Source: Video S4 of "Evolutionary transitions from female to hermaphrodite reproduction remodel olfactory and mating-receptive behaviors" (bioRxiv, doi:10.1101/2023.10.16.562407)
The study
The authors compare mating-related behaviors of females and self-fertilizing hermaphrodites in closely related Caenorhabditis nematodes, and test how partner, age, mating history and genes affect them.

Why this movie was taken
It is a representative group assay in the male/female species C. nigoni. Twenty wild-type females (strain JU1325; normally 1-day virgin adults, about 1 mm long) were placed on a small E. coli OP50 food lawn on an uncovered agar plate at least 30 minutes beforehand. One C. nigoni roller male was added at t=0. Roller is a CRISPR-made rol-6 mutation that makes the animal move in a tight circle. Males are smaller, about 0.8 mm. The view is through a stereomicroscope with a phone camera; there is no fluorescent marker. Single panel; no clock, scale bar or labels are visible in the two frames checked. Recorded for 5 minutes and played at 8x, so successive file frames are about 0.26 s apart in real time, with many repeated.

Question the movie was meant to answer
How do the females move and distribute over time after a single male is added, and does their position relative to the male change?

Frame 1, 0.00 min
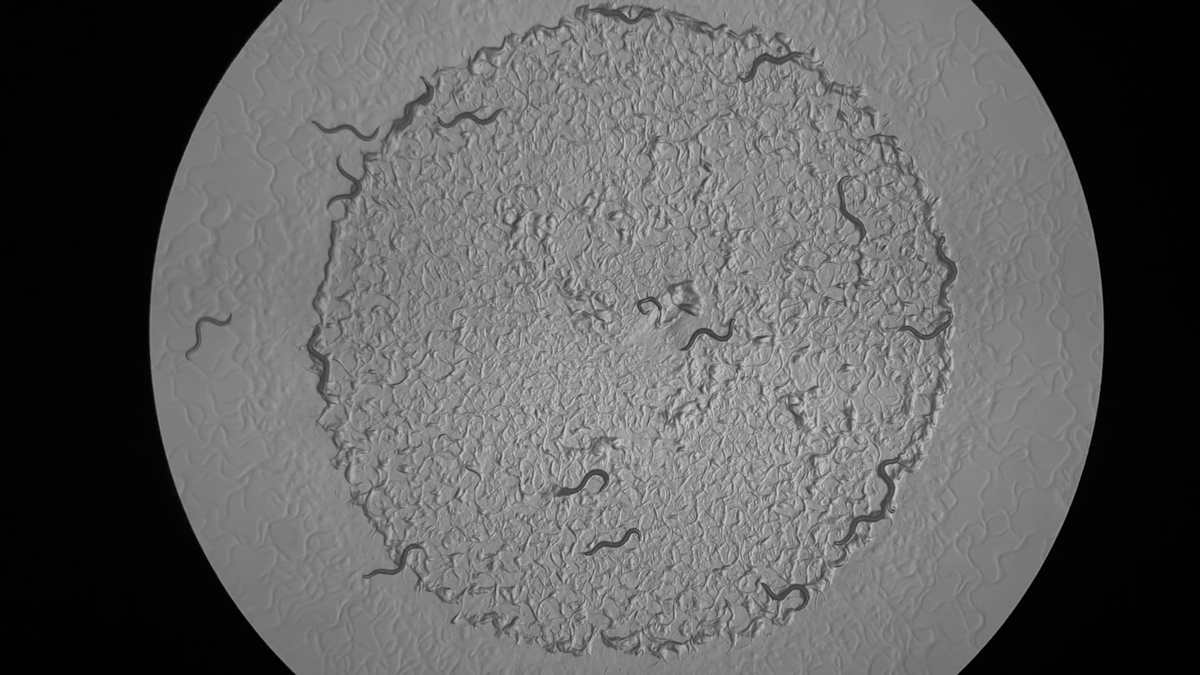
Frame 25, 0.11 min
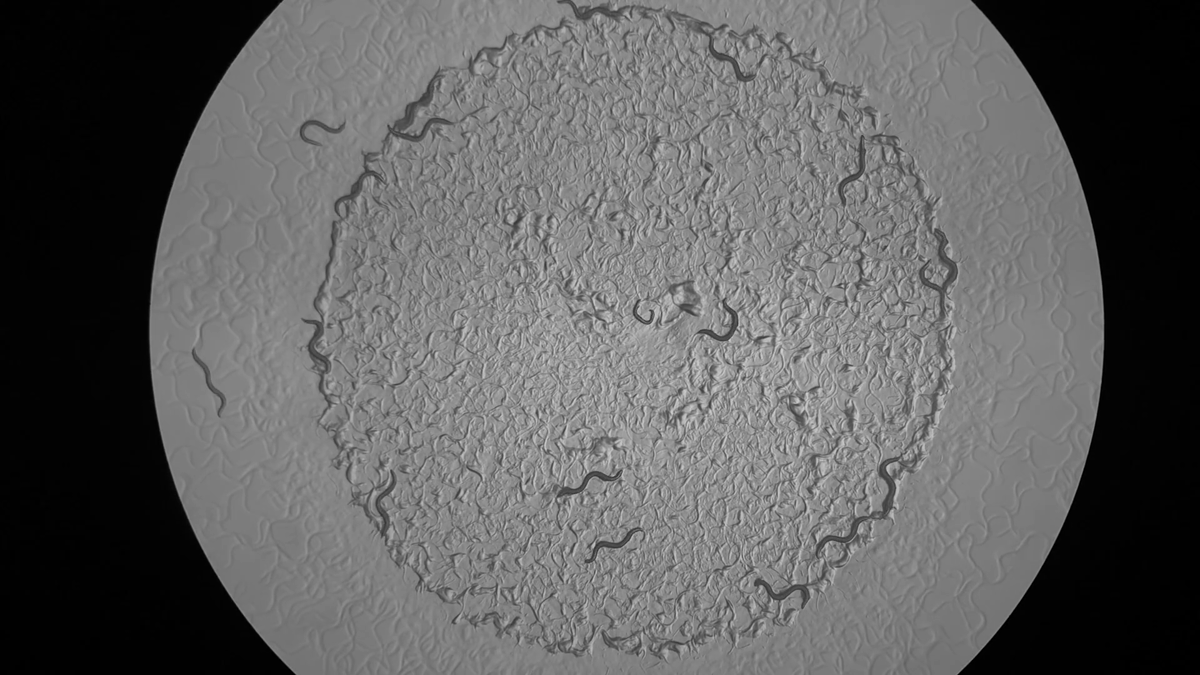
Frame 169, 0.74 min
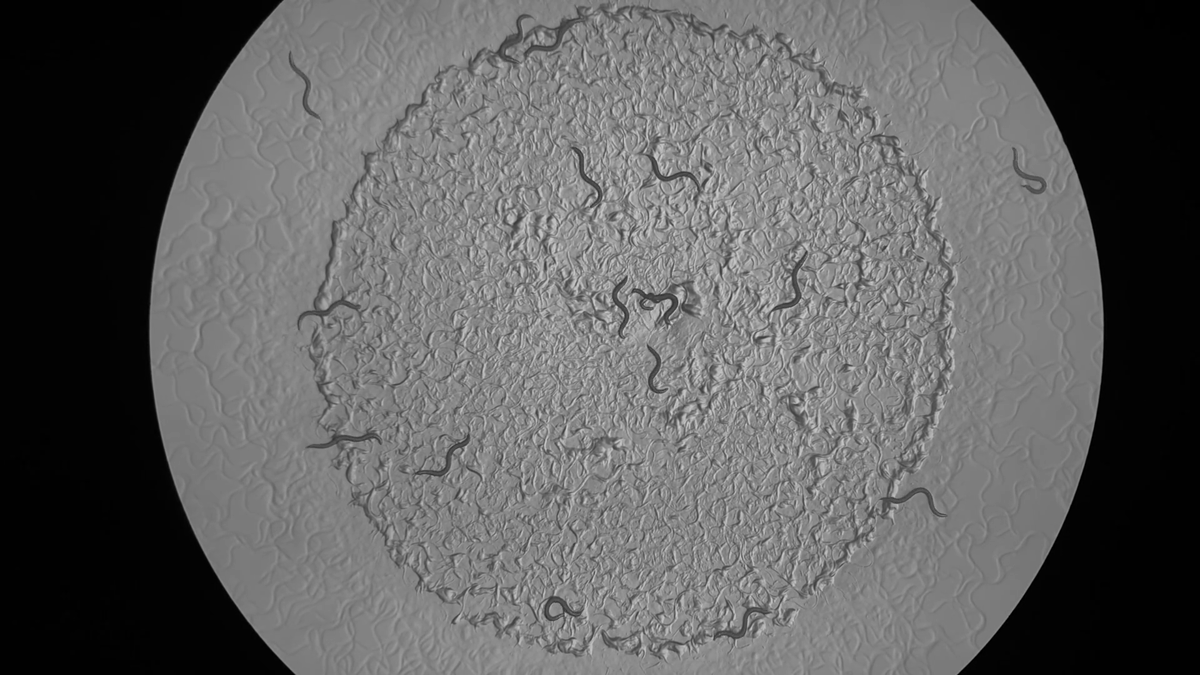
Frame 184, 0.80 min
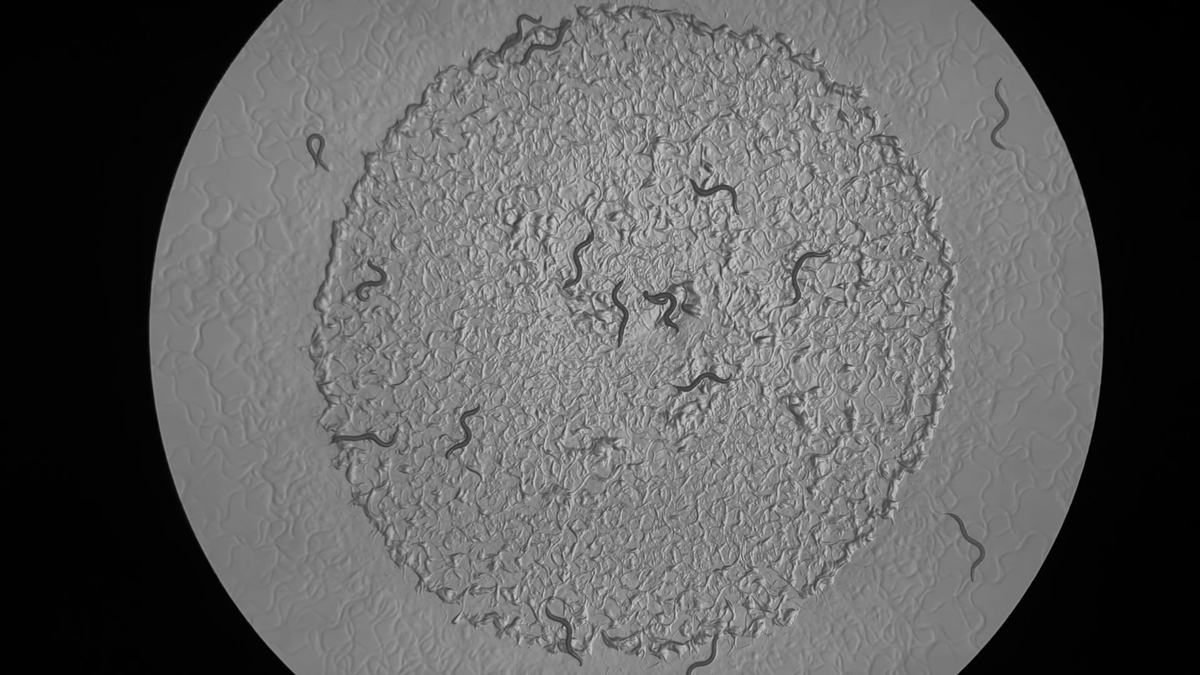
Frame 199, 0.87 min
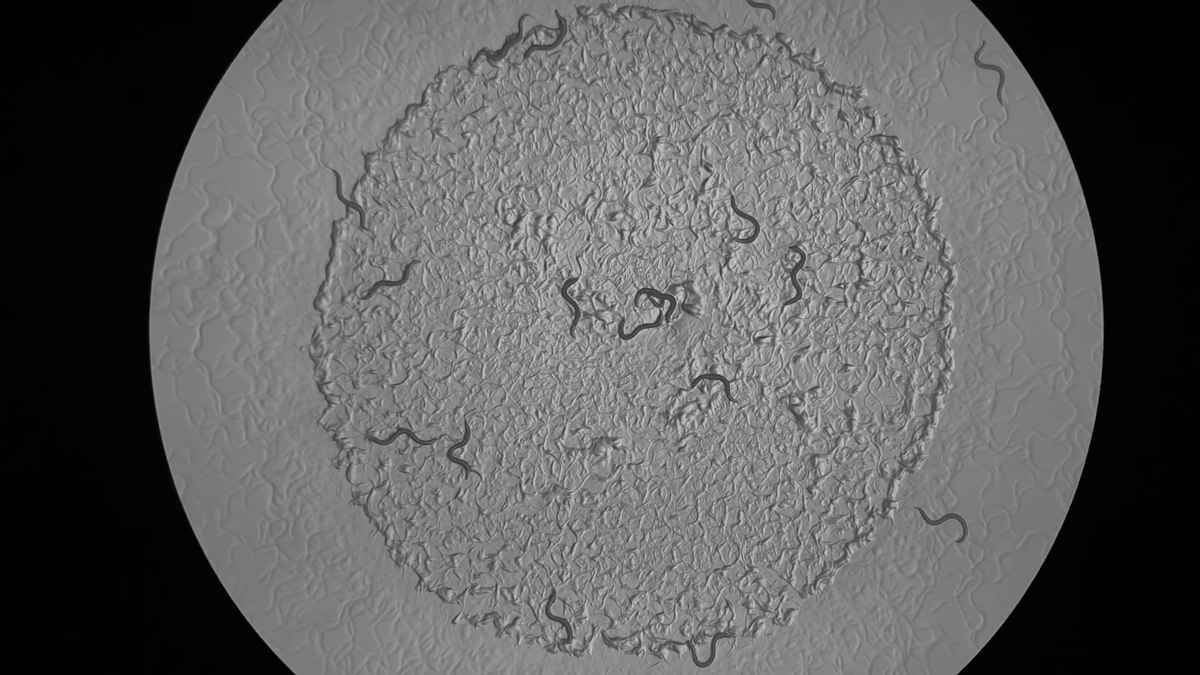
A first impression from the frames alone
Scattered virgin females collect into one knot at a nearly stationary male. Seen: females are dispersed at 0.00 min. A knot of five or more is present by 1.37 min, and only one loose animal remains in view at 4.25 min. Because the male hardly travels, the females cover the distance, some crossing about four body lengths of lawn. Established: Caenorhabditis mate search is usually described as males tracking females. Inference: C. nigoni females are themselves attracted over distance and then retained, probably by a male cue. The male is hidden after about 1.37 min and there is no male-free control.

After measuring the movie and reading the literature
Female worms gather around a single male
In one movie, about 18 visible loose female worms became one or two as a knot formed where a male was placed, which is the result the movie was published to show.

The reader saw scattered virgin females gather into one knot around a male that barely moves, and inferred attraction at a distance followed by retention. The observation is confirmed in the one movie of this assay; the inference is right, but it is the paper's controls and not this movie that establish it.

The small male curls beside a pick mark near the lawn centre, shifting about 20 px in the opening frames; the first female reaches him at about 0.28 min. The camera does not drift. Loose females in view fall from about 18 worm-areas to 9 at 1.45 min, 5 at 2 min and about 1 at 4.2 min. At 5 min two are loose, one of them having just left the knot. Females begin on average about four body lengths away.

Two tests speak less clearly. There is no sham-touch or male-free movie to compare with. And although 37 of 56 track fragments end nearer the male (p=0.02), only 11 of 18 that start inside the lawn do (p=0.26), and decoy points 120 px away score like the male. Overall only 59% of steps go inward. From the movie alone, wandering or return from the lawn edge followed by trapping cannot be firmly excluded.

The paper excludes it. Roller females draw almost no females. Thirteen replicate groups all gather, though unevenly, from about 6 to 19 of 20; single females approach single males with the same dynamics, n=52. A male on a pedestal about 3 mm away draws females through air. L4 females score near zero and mated females low. Females with either of two odr-7 mutations score near zero, even when stimulated to move. A third odr-7 insertion behaves like wild type, which the authors discuss as bypass of the inserted stops. The reciprocal movie, males collecting on one female, shows the same collapse.

Female attraction was also known earlier in C. remanei, where a male volatile has since been identified. So the reader's premise that males do the tracking is a fair generalisation only.

What stays untested is whether the late knot is held by odour, sedation or contact among females, because the male is hidden and published counts include females touching each other. Verdict: real, correctly interpreted, the headline of the source paper, with nothing left as new.

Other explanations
1. Attraction to the pick pit or disturbed food: about 1%. For: pit beside the male, no sham movie. Against: roller females as targets draw almost none; odr-7 and L4 females score near 0 with a male placed the same way.
2. Random roaming, or return from the lawn edge, plus trapping on contact: about 3%. For: only 11 of 18 interior-start tracks go inward, and decoys score like the male. Against: interior-step index CI just above zero (0.02-0.53); pedestal gathering without contact; moving odr-7 mutants do not collect (Fig S2G).
3. Attraction to a mating pair or to other females as the sole cause: about 1-2%. For: most arrivals follow the first contact. Against: single-female assays and no clustering around roller females.
4. Artefact: below 1%. No drift; knot plain by eye. Females outside the view make 'one loose' an in-view count.

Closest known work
Nearest: the source preprint 10.1101/2023.10.16.562407 (opened): same movie, same claim; nothing is left as new.
PMC5728554 (opened, passages): C. remanei females are attracted to male cues in a flow arena, more to virgin males. Same: female attraction without contact. Differs: species, liquid device.
PMC13687015 (opened, passages): C. remanei males make the volatile methyl 3-methyl-2-butenoate, attractive to females. Differs: species, named chemical.
PMC12458352: preprint of the above, search listing only. PMC12843523: abstract only, C. elegans hermaphrodites speed up on male contact, a contrasting case.
The source also cites earlier C. remanei work on females approaching mating pairs and airborne transmission over about 1 mm (not opened).

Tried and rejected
Plain median background erased the knot; replaced by an early-frame background. Knot area as a worm count: rejected after about 2 min (overlap). In Video S5 the knot area reads 0 at 1.08 min when the knot is not picked up, so only the loose-area end point is used. Inward index as a locator of the attractant: rejected, decoys score equally. Lawn-interior steering test: inconclusive. Dwell time per worm: not attempted, identities are lost in the knot.

